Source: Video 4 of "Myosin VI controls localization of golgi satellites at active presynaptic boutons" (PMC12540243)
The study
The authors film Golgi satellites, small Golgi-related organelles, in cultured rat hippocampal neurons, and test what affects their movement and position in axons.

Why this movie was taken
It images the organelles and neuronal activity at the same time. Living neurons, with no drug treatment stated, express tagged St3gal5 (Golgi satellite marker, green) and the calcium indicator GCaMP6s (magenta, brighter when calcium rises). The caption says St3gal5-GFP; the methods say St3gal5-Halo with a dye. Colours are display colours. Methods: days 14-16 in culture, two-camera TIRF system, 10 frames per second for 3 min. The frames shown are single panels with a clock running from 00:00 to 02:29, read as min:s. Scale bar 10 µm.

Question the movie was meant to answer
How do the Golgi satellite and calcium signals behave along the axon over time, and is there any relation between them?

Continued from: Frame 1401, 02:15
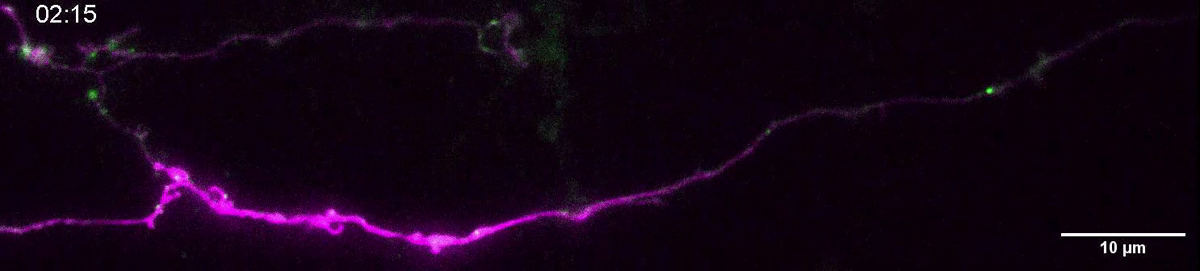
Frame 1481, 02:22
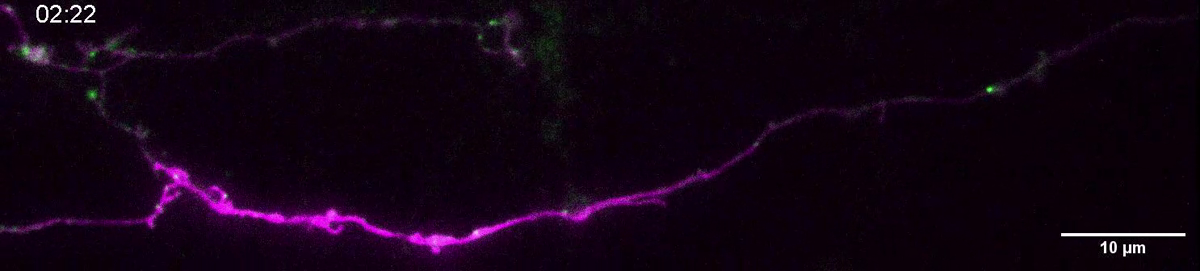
The axon continues to hold calcium high in its core domain, from the lower branch point past the largest St3gal5 cluster, now about 20 seconds after the surge began. Only a modest weakening appears by 02:22, so entry or release still nearly matches clearance. Such persistence suggests sustained firing, leaky local stores or failing extrusion; light-induced stress cannot be excluded. The outer lower branch slowly loses GCaMP6s signal, while the shaft beside and beyond the thin process dims until about 02:19, then partly recovers by 02:22.

A satellite that had sat at the bend of the distal shaft since the start now travels about 1.5 µm back toward the branch point by 02:19, reaching about half a micrometre per second, and stops again. A fainter punctum stays behind at the bend. A weak, one-second calcium flash passes this stretch at 02:17, but the satellite was already moving, so the flash did not start the run. It stops a second or two after the flash, which a single case cannot separate from chance.

Separately, the short process at the upper fork flashes at 02:20 and is near baseline by 02:21 while the linking segment stays dim. The satellite at its base and those in the sustained domain stay put.

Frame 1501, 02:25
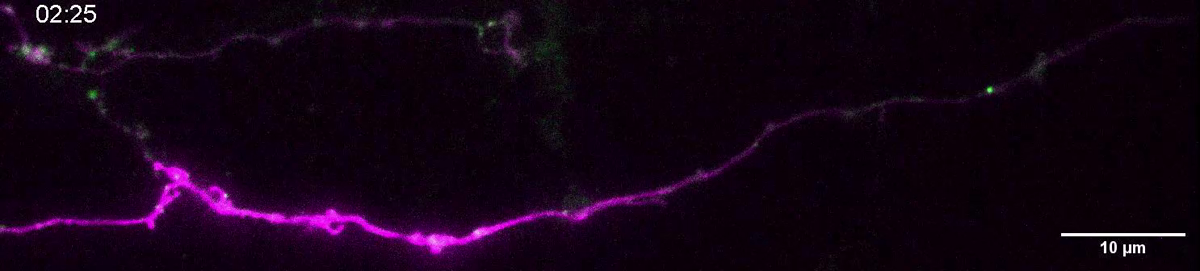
The axon gives its core calcium domain a fresh push that is routed into the lower branch, while the opposite edge winds down. GCaMP6s strengthens around 02:23 along the satellite-bearing arm and its outer corner. The outer branch then brightens from that corner outward, over about 10 µm in roughly a second and a half, and keeps gaining until 02:25. At about 7 µm per second this is somewhat quicker than the spread seen earlier in the linking segment, but still far slower than an action potential. Regenerative ER release, diffusion from fresh entry at the corner or channels opening in sequence could each produce it.

The linking segment stays near baseline although it meets the same branch point. At 01:53 it rose together with this branch, so their coupling is not fixed; the segment may now be inactivated or less well driven. The thin process and the shaft beyond it fade gradually, consistent with clearance outpacing weak input there.

Compact satellites at the branch point and on the arm hold position through this added rise, and the round and distal satellites stay put in low calcium. Immobility therefore continues at both calcium levels.

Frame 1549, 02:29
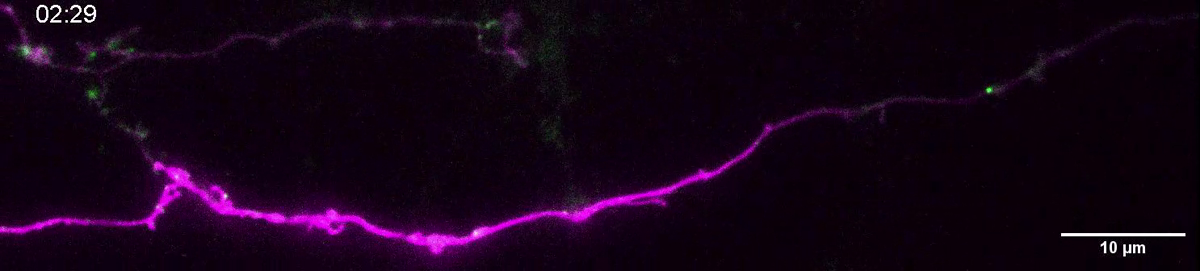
The axon extends its core calcium domain distally while the core stays high. From 02:25, GCaMP6s re-brightens beside the thin process, and that process rises with it. Over about two seconds, the bright stretch gains roughly 10 µm, reaching the next bend in the shaft by 02:28, and then levels off. An advance of about 5 µm per second resembles the earlier slow spreads and suits regenerative ER release, or diffusion from fresh entry; a spike would cross this stretch in milliseconds, though repeated spikes could build calcium gradually. Beyond the bend the rise weakens sharply, so clearance probably exceeds supply there, and the bright distal satellite remains in low calcium.

The satellite that recently ran back from the bend stays still as calcium reaches it, as do the round satellite, the distal one and those at the branch point and on its arm. The two that travelled to the swelling beyond the cluster around 01:15-01:18 are still there more than a minute later, and calcium around them has stayed raised for most of that time. That fits retention at an active site, but other satellites hold just as firmly in quiet stretches. Calcium therefore does not visibly mobilise stationary satellites, and whether it helps hold the new arrivals remains open.

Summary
In this axon, most St3gal5-marked Golgi satellites sit anchored or paused at branch points and swellings, a few travel, and the cytosol around them handles calcium in semi-independent domains. At about 00:16 GCaMP6s rose within 0.3 s across some 40 µm and halved in about half a second, as expected of a single spike. Local rises followed around the largest cluster (00:23-00:40, 00:43-01:05). From 01:17 other domains gave larger rises: the upper branch, the far distal shaft (01:27, 01:46), the linking segment (01:32) and the loop (01:59, after weaker flashes from 00:40). From 02:03 a surge joined the cluster to the lower branch point and lasted to the end. Meanwhile a satellite left the lower branch point at 00:11 and advanced, with pauses, at about 0.5 µm/s to the cluster. It and a cluster satellite then moved on into the next swelling, arriving at 01:15-01:18, and two remained there for the rest of the movie.

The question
The movie answers partly. Calcium does not visibly mobilise stationary satellites: those at the lower branch point hold from quiet (01:20) through sustained calcium (02:04, 02:29). Runs also start in low calcium (00:11, 00:25, 00:43, 02:15). Nor does calcium stop movement everywhere: the traveller paused at 00:16-00:25 and 00:31-00:35 mostly near baseline, yet crossed the cluster's strong rise at 01:00-01:03. What links the two signals is place. Two satellites settled in one swelling (compare 01:05, 01:18 and 02:29) as its calcium climbed, and stayed while it was raised for most of the following minute. This fits capture at an active bouton, and a companion recording with an active-bouton label shows a satellite dwelling at a labelled swelling for over a minute before leaving. It does not separate calcium from the bouton's own anchors. Bleaching and bright GCaMP6s hide fainter carriers, and this is one axon.

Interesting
Two satellites moved in succession and docked together, one setting off as the other reached it. They may share a track or exchange content at contact. Confidence is high for the convergence, low for exchange, because they touch inside the cluster. Photoconverting one satellite would follow its identity. At boutons, the scaffolds ELKS and CAST are linked to capture or enrichment of Rab6 carriers (PMC13371527); depleting them, or actin, while clamping calcium would test what holds satellites.

Neighbouring axon segments respond separately: at 02:29 the linking segment is quiet beside a saturated-looking branch point, though both rose together at 00:16. Channels, ER stores or clearance may differ locally. I am confident of the pattern, not the cause. Tetrodotoxin, calcium-channel blockers or ER-store depletion, plus a voltage indicator, would separate these.

Calcium rises lengthen, from seconds early on to more than 25 seconds at the end. This could reflect increasing firing, failing extrusion or light-induced stress; I cannot choose among them. Lower light and measurement of recovery in darkness would test stress.

